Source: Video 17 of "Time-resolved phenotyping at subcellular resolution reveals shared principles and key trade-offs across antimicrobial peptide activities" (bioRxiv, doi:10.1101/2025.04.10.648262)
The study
The authors use time-lapse fluorescence microscopy to compare how natural antimicrobial peptides and synthetic mimics affect E. coli as single cells, in dense populations and in biofilms.

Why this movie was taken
It is one of a set of biofilm experiments, each with a different peptide, plus a no-peptide control. E. coli ATCC 25922 carrying a GFP plasmid was grown on glass for 3 h without flow and washed, then filmed at 37°C. PR-39, a proline-rich peptide, was added at twice its minimal inhibitory concentration (measured in dilute culture) about 1 h after imaging began. Green: GFP, the cells. Magenta: SYTOX Orange, a dye marking cells with a permeabilized inner membrane. Layout: 3D side views of GFP (top left) and SYTOX Orange (bottom left); top view of both overlaid (right). Deconvolved widefield z-stacks, one every 30 min; printed clock 0 to 23 h. Scale bars 20 µm.

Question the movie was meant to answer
What happens to biofilm growth and to inner membrane integrity after PR-39 is added?

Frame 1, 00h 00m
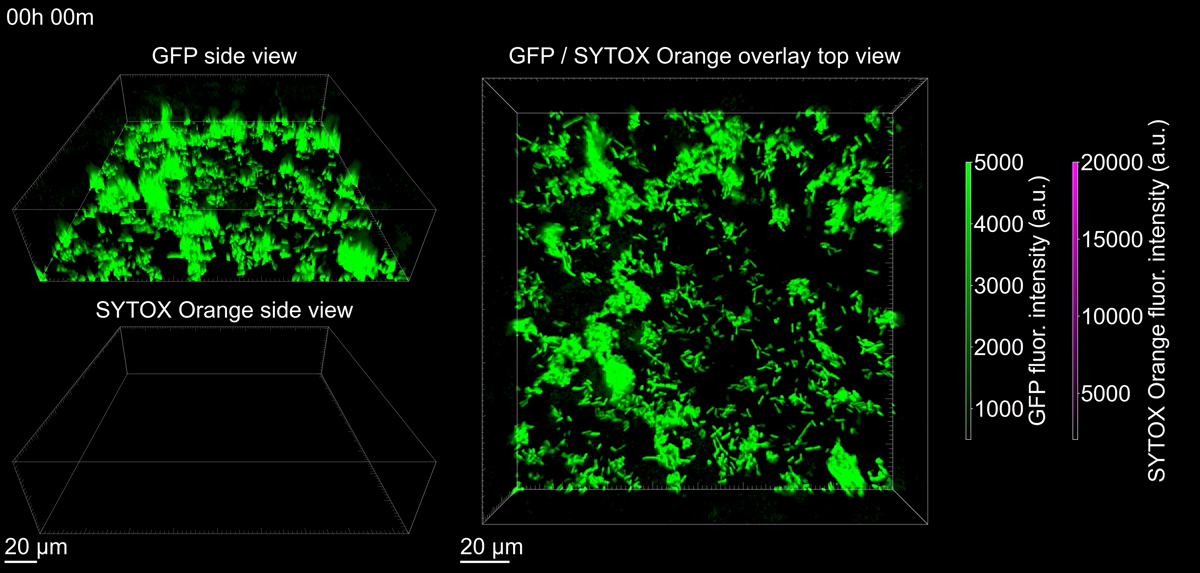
The system is a young E. coli biofilm: rods attached to glass by surface adhesins and held to one another, probably with some secreted matrix, growing and dividing in place so that clusters thicken into a layer. Each cell makes GFP in its cytoplasm, so GFP reports where cells are and, roughly, whether they keep making and retaining protein. SYTOX Orange cannot cross an intact inner membrane; it lights up only when that barrier fails and the dye reaches DNA.

PR-39 will test both readouts about an hour from now. In other work, proline-rich peptides cross the outer membrane, enter largely through the inner-membrane transporter SbmA and block the ribosome, so growth can stop without lysis; at higher doses some also permeabilize membranes. Dense cells may also soak up peptide, making a dose set in dilute culture less effective here.

Before treatment, the biofilm is at the microcolony stage. Single rods and small groups lie flat on the glass between dense clusters several cells thick, with much surface still uncolonized; widefield blur along the vertical axis probably exaggerates the clusters' height. Cells are strongly GFP-positive, and no SYTOX Orange signal rises above the display threshold, so inner membranes appear intact throughout the population.

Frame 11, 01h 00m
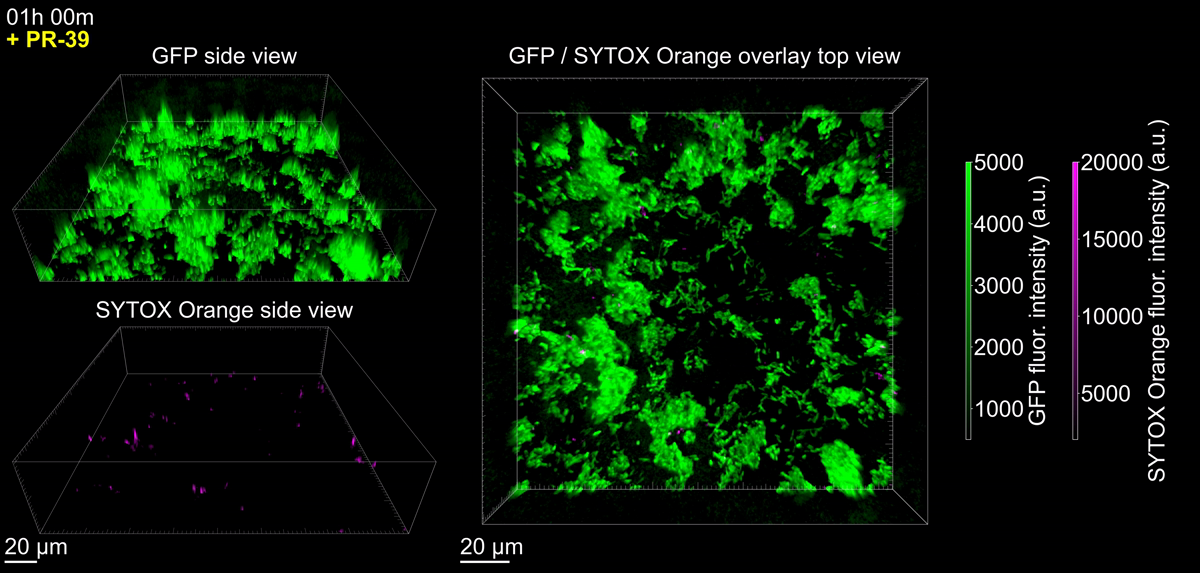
The biofilm is growing before the peptide can have had much effect. Clusters widen and begin to merge, and many sparse rods have become small rafts, as expected when daughters stay attached after division; the glass they cover rises by about a fifth in this hour. Some surface between them remains open or has lost cells, so detachment or rearrangement probably accompanies growth. Individual rods are already dimmer in GFP by 30 min, before PR-39, and attached cells in the untreated control dim over the same hour, so this is not a peptide effect; division is probably diluting GFP faster than it is made, though photobleaching could contribute.

The first SYTOX Orange-positive spots appear only now, with PR-39 addition: a few dozen, scattered among sparse cells and clusters, while most cells stay unstained. A small subset therefore has a breached inner membrane. The untreated control shows almost no dye signal at this time, so PR-39 has probably permeabilized the most susceptible cells within minutes, although disturbance during addition could account for some. Ribosome inhibition would not show this soon.

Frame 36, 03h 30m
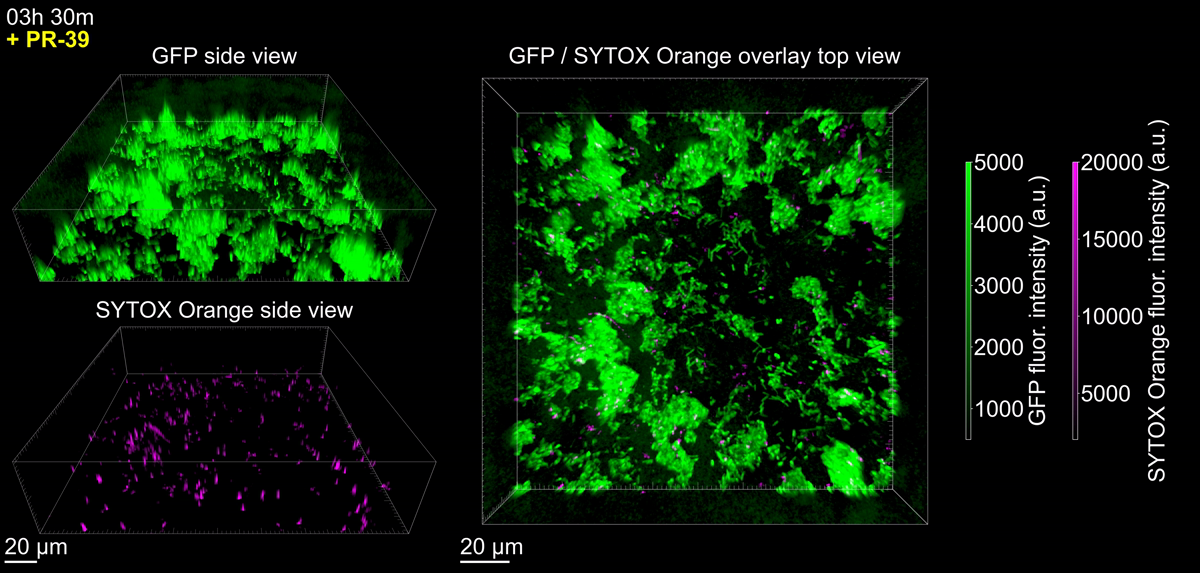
PR-39 now appears to hold the biofilm in near-arrest. For two and a half hours, clusters keep almost the same outlines, many sparse rods and chains stay in place and the gaps do not fill. In the untreated control, attached cells instead keep dimming, and by 3h 30m the clusters have largely given way to a fluid crowded with free cells. Neither happens here, so crowding or nutrient limits cannot explain the stall. Arrest without wholesale lysis fits ribosome inhibition.

Inner-membrane failure spreads slowly, cell by cell. SYTOX Orange-positive cells increase little until about 2 h, then more steadily, from about 50 to about 200 by 3h 30m, reaching scattered single cells and cluster interiors. PR-39 therefore probably reaches cells within clusters, and the delay suggests either gradual accumulation to a permeabilizing dose or breakdown secondary to arrest. A GFP-poor, dye-positive line nearly 30 µm long stretches between clusters at 3 h and is only a beaded trace by 3h 30m; it is either a dead filament or a strand of released DNA, so not all dye marks a normal rod.

Most cells retain GFP. After the early dilution it falls only slightly to 2h 30m, as expected when division stops. It then steps up by roughly 13% in clusters and sparse rods together at 3 h, as a faint haze appears. So uniform a step is probably partly an imaging change rather than new synthesis; the haze may be unattached cells or leaked GFP.

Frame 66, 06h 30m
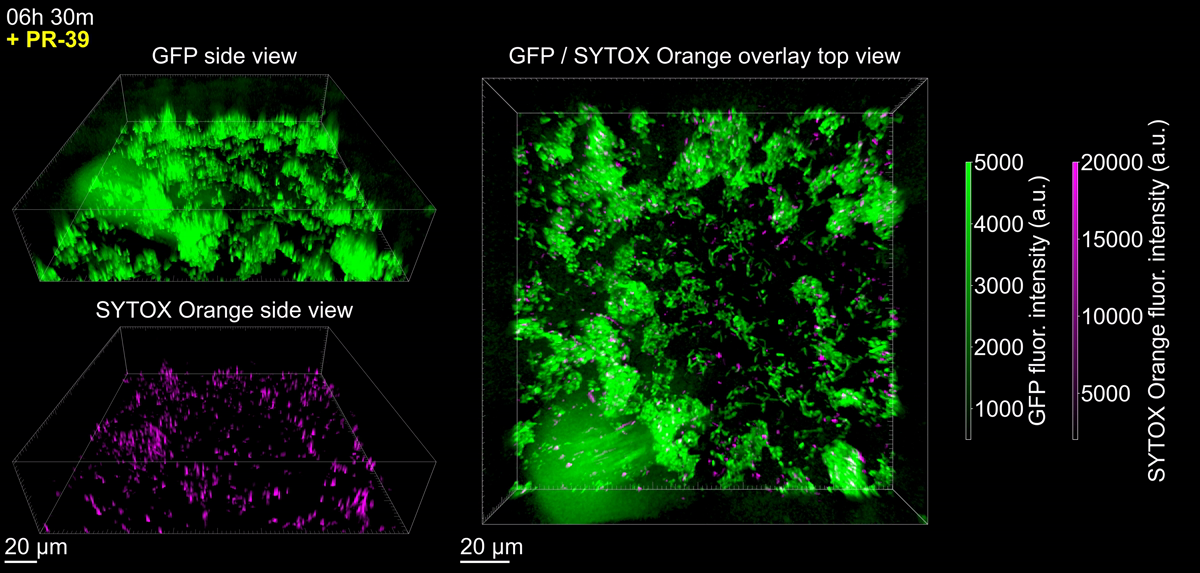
PR-39 continues to hold the biofilm in near-arrest while inner membranes fail in a growing minority of cells. For three more hours the clusters keep their outlines, sparse rods and chains stay recognizable and open glass is not colonized, so neither regrowth nor wholesale lysis is evident. SYTOX Orange-positive cells accumulate gradually, both on open glass and in clusters, without a wave moving inward from cluster edges. That favours cell-to-cell differences in peptide uptake or in surviving prolonged arrest over slow penetration from outside. Many stained sparse cells show little GFP, suggesting it leaks out once the membrane opens; in clusters the two signals coincide, but intact neighbours may supply the GFP.

At 06h 30m a large, diffuse GFP-bright mass abruptly covers one corner. Growth cannot build this in 30 minutes within a stalled layer; it is probably a detached aggregate drifting in from elsewhere, blurred by motion or defocus. SYTOX Orange shows no matching mass, so most of its cells are probably intact.

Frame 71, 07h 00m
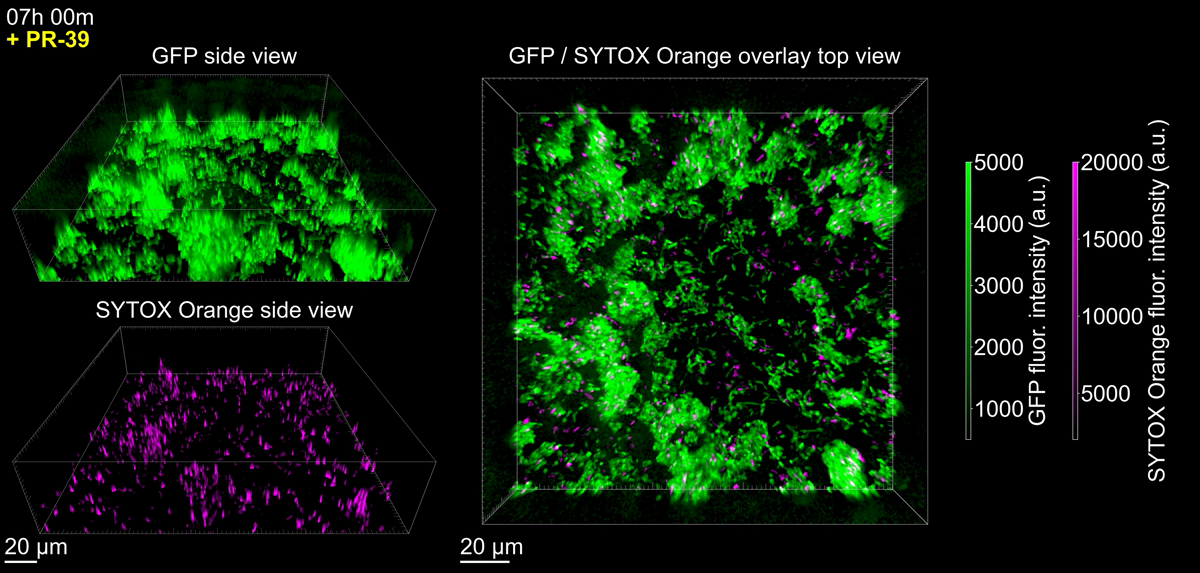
The large drifting aggregate has gone from most of the corner within one interval, supporting the earlier reading that it was loose material passing over the biofilm rather than growth. Attached rods and small groups are again visible where it lay, several of them SYTOX Orange-positive, so its passage did not strip this patch of glass bare.

A piece of GFP-rich material about 20 µm across has, however, come to rest beside the neighbouring cluster. It fills the gap between that cluster and the next one, where only sparse cells lay at 6 h, while the older cluster keeps the shape it had before the mass arrived. Stalled cells could not build this in half an hour, so it is probably a fragment of the passing aggregate, or another like it, that has settled. It is slightly streaked, so it may still be moving during the z-stack.

Elsewhere, the clusters keep their outlines and open glass stays uncolonized, so near-arrest continues. Inner-membrane failure is now speeding up: SYTOX Orange-positive cells are about a sixth more numerous than at 6h 30m and their stained area is about a third larger, in clusters and on open glass alike. Most cells still exclude the dye.

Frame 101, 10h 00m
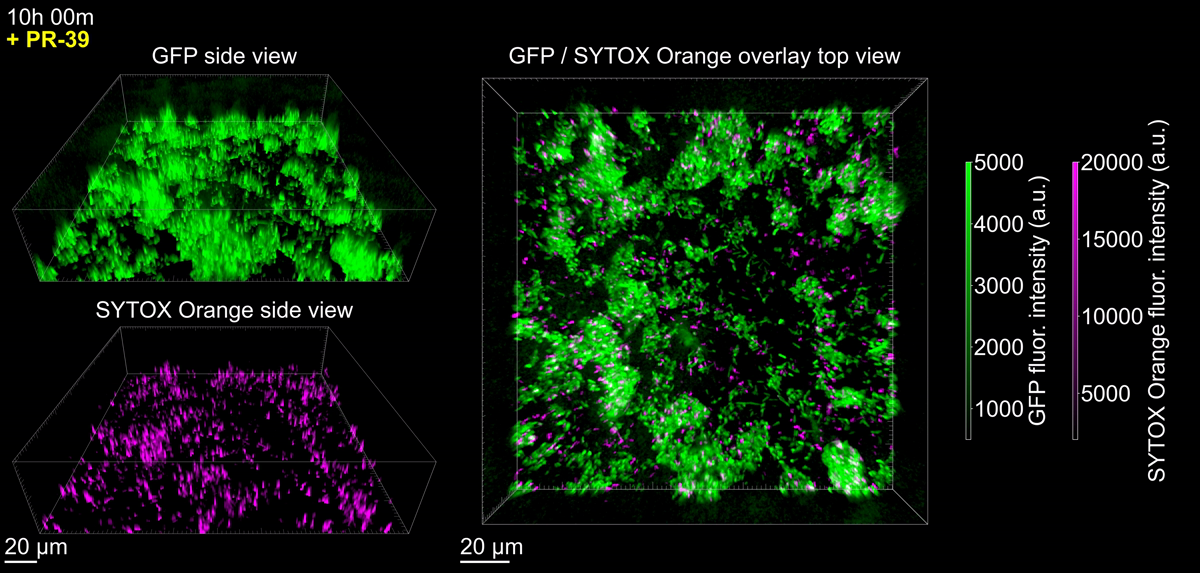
PR-39-treated cells keep losing inner-membrane integrity while the biofilm stays in near-arrest. SYTOX Orange-positive cells rise by more than a third over these three hours, with most of the increase by about 9 h and little further change by 10 h. They are spread through clusters and sparse cells alike, still without an inward-moving front, so permeabilization probably follows each cell's accumulated peptide or damage. Most cells still exclude the dye, though exclusion does not show that they could resume growth.

The clusters keep their outlines and open glass is not filled. GFP fades by several percent across the clusters, as expected if cells make little new protein while some leak or bleach. The material that came to rest between two clusters at 7 h stays in place, so it has attached rather than drifted on. Diffuse GFP-rich masses pass at 07h 30m and 08h 30m, so loose aggregates are still being shed somewhere. Some stained sparse cells also vanish between time points, about a third in each half hour, probably by detaching or shifting, or perhaps by losing DNA. The stained cells present at one time therefore probably undercount all those permeabilized so far.

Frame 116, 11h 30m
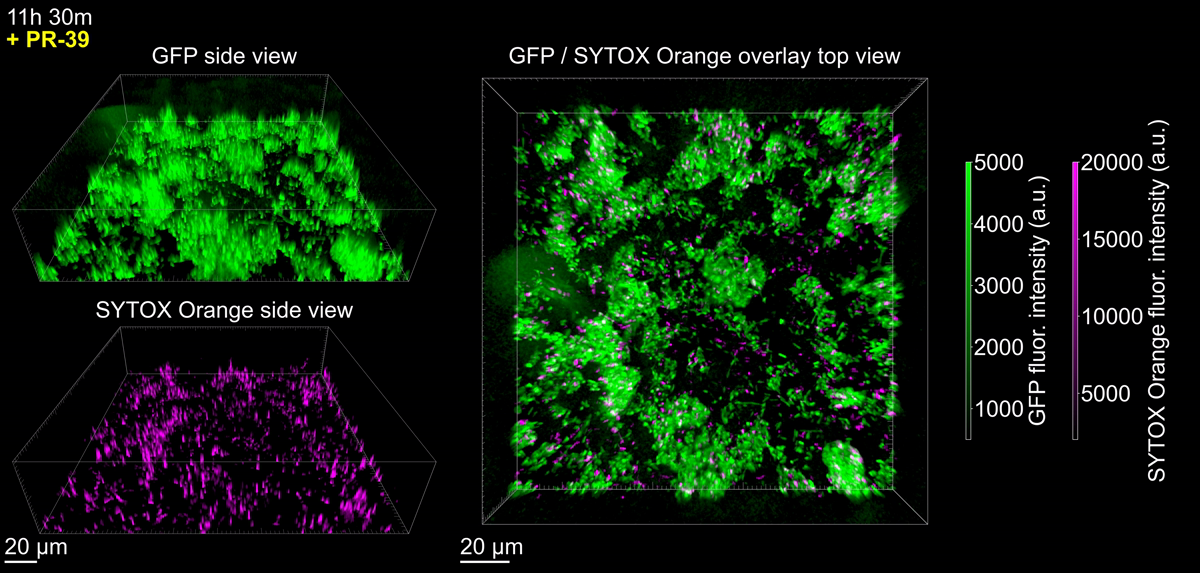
Attached cells remain in near-arrest, and the main change is arrival rather than growth. At 10h 30m a GFP-rich clump appears at the biofilm's edge, over a patch that held only scattered rods at 10 h, and stays. At 11h 30m a larger, rounded aggregate, about 25 µm across, sits over the sparse central rods, where only scattered cells lay half an hour earlier. Stalled cells could not build either that fast, so both have probably settled from the fluid after detaching elsewhere. Unlike the drifting masses, their cells are resolved, suggesting that they rest on or near the glass, though the second may not yet be attached. Few of its cells carry SYTOX Orange, so most still have intact inner membranes. A diffuse mass at another edge at 11h 30m is probably still loose.

Inner-membrane failure shows no clear net rise over these 90 minutes: the number of stained cells is flat and their stained area slips by almost a tenth. Many GFP-positive rods keep their places, whereas SYTOX Orange-positive sparse cells appear, shift and vanish between time points. Permeabilized cells are therefore probably held less firmly, or some are drifting in; a flat count could hide continuing permeabilization balanced by loss.

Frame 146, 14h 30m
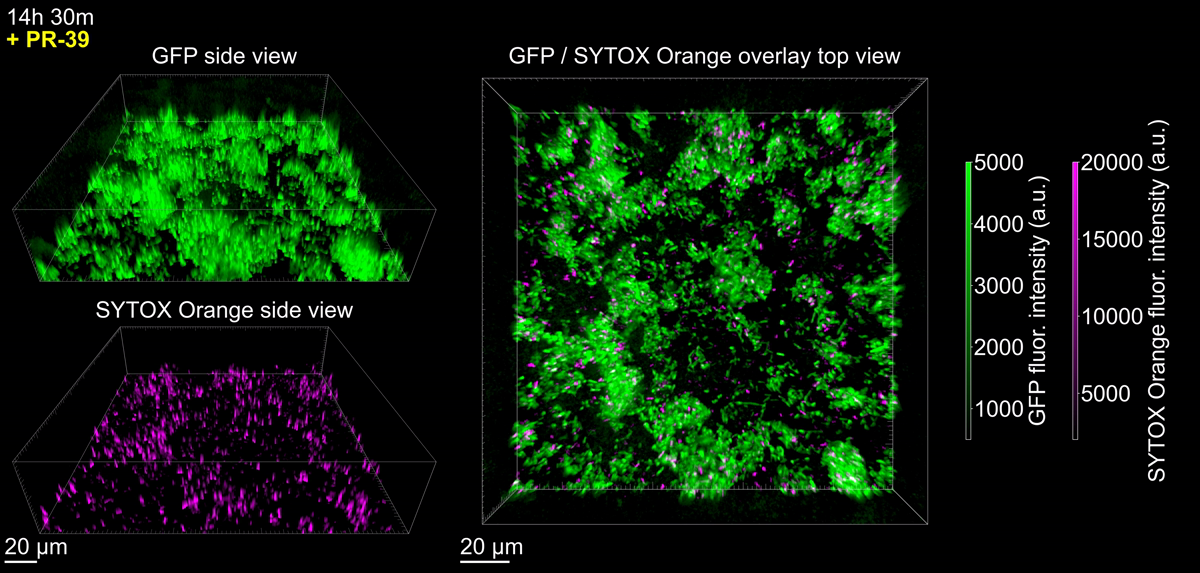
The biofilm stays in near-arrest, and new inner-membrane failures no longer outpace the loss of stained cells. The SYTOX Orange-positive population falls by nearly a fifth over these three hours, by a little over a fifth on open glass and by about an eighth within clusters. Stained cells turn over in both places, and only a minority can be recognized in the same spot three hours later. Detachment of permeabilized cells probably contributes, as may DNA breakdown or dye bleaching; the decline does not show membranes resealing. Most remaining cells still exclude the dye, so they are either less susceptible or carry too little peptide to be breached. Peptide bound up by dead cells and debris could also be slowing new damage.

The aggregate that arrived at 11h 30m keeps its place through 14h 30m, which supports the settling interpretation and suggests that it has now adhered. It shifts slightly in outline but does not spread, and few of its cells are stained, so intact membranes do not bring visible growth here either. A smaller clump lands beside the lower clusters at about 13 h, shifts a little and stays. Another loose, GFP-rich mass crosses a corner at 13h 30m and is gone by 14h, so material is still moving through the fluid.

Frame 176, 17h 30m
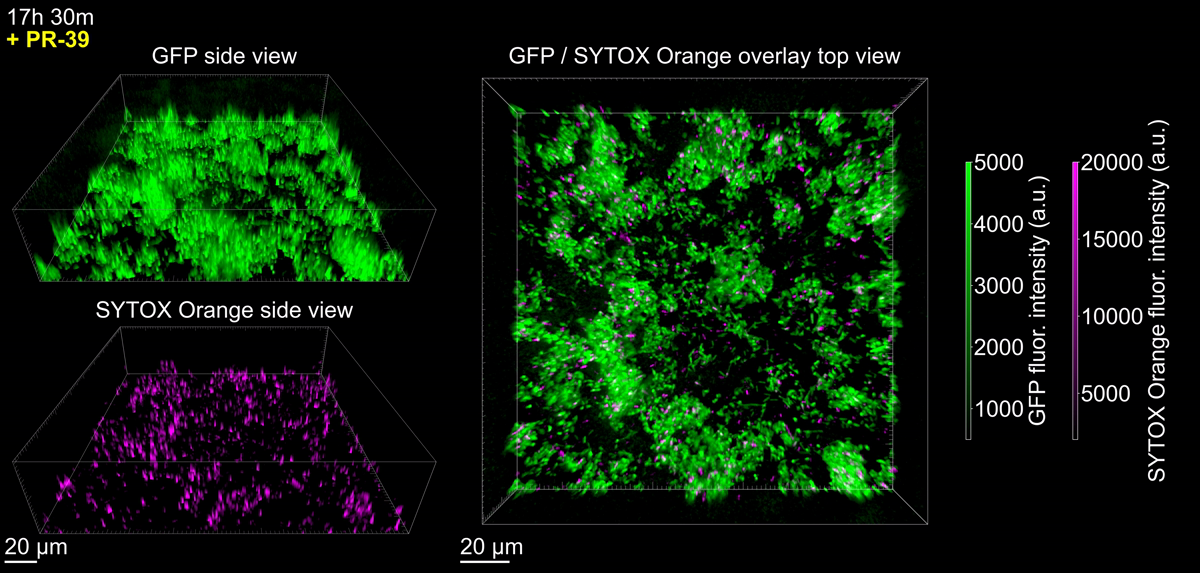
The biofilm remains in near-arrest, and its permeabilized population keeps shrinking slowly because stained cells are lost slightly faster than they are replaced. SYTOX Orange-positive cells fall by about a tenth over these three hours, almost entirely on open glass, while their number within clusters holds nearly steady. Most individual stained spots nevertheless change place or disappear in both settings, so new failures or arrivals must continue. One long stained filament beside the lower clusters, seen from 15 h, stays put but dims by 17h 30m. Dye signal can therefore fade without a cell detaching, probably through DNA loss or bleaching.

GFP-positive cells largely stay put. The main clusters keep their outlines, and a long GFP-positive filament or chain near the lower cluster is recognizable throughout, with no obvious lengthening. The aggregate that settled at 11h 30m remains attached in place without clear expansion, further supporting adhesion. Small shifts among sparse rods are too inconsistent to show regrowth.

More than 16 h after PR-39 addition, most cells still retain GFP and exclude dye. Growth arrest therefore extends well beyond the permeabilized minority, consistent with an intracellular target such as the ribosome. Nutrient depletion is an unlikely main cause, because the untreated control supported far more cells long before this time, but viability remains untested.

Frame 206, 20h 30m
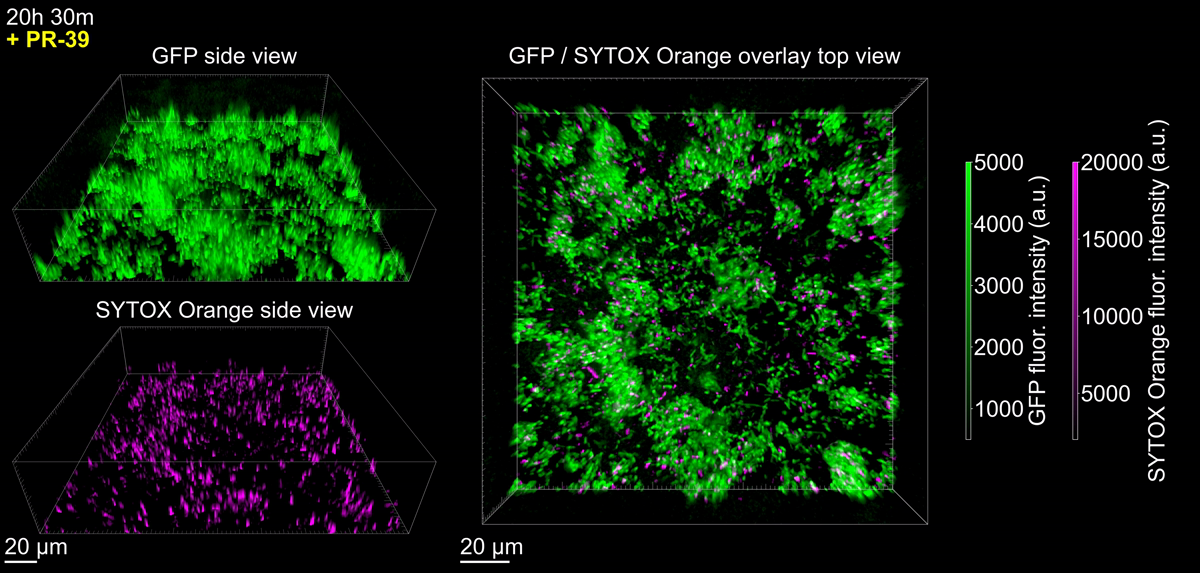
The biofilm stays in near-arrest, but its permeabilized population has stopped shrinking. SYTOX Orange-positive cells become modestly more numerous from about 18h 30m, mainly among sparse cells on open glass, so the earlier decline did not mark the end of membrane damage or of the supply of damaged cells. Some intact cells probably fail late, after long arrest or starvation, while others arrive already stained, since many stained rods still appear, shift or vanish between time points.

One long SYTOX Orange-positive filament appears at 19h beside the large cluster and stays through 20h 30m. It shows no clear GFP-positive precursor there, so it may have settled after permeabilization. A small GFP-rich clump seen from 19h keeps shifting over the open glass and is probably loosely tethered.

The main clusters, settled aggregate and long chain keep their places without clear expansion. Most cells still retain GFP and exclude dye, so no regrowth is evident 19 h after PR-39 addition.

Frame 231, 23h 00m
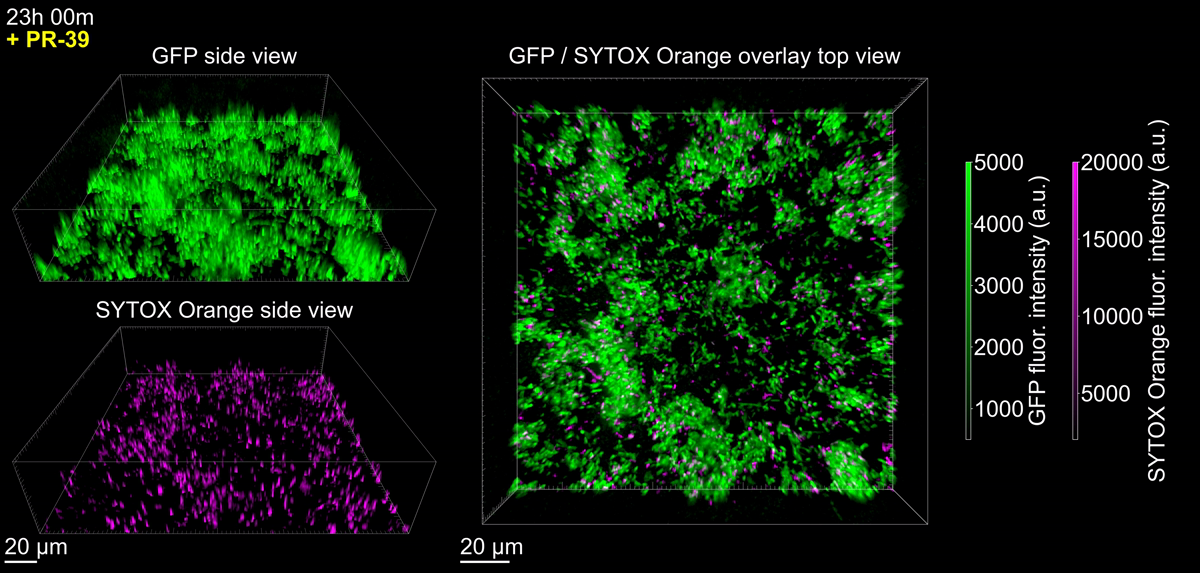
The biofilm ends the movie still in near-arrest, 22 h after PR-39 addition. The main clusters and the settled aggregate broadly keep their outlines, though they look dimmer and somewhat looser than earlier, and the open glass has gained only scattered rods, never new microcolonies. The population neither escapes inhibition nor disperses.

Inner-membrane failure remains confined to a scattered minority. SYTOX Orange-positive cells are at most slightly more numerous than at 20h 30m, in clusters and on open glass alike, so new damage and arrivals roughly balance losses. The long stained filament beside the large cluster is still in the same place at 23 h, only thinner and dimmer, so it is firmly held while its dye-stained DNA is probably being lost or bleached. The shifting GFP-rich clump is also still present, a little nearer the lower cluster, so it remains loosely tethered.

Overall, PR-39 appears to stop growth far more effectively than it breaches membranes, as expected if ribosome inhibition dominates and permeabilization is slow and secondary. The untreated control fills the imaged volume with cells and shows almost no dye, so both the arrest and the membrane failure follow peptide treatment rather than nutrient limits or age alone. The movie cannot show whether GFP-positive, dye-excluding cells are alive.

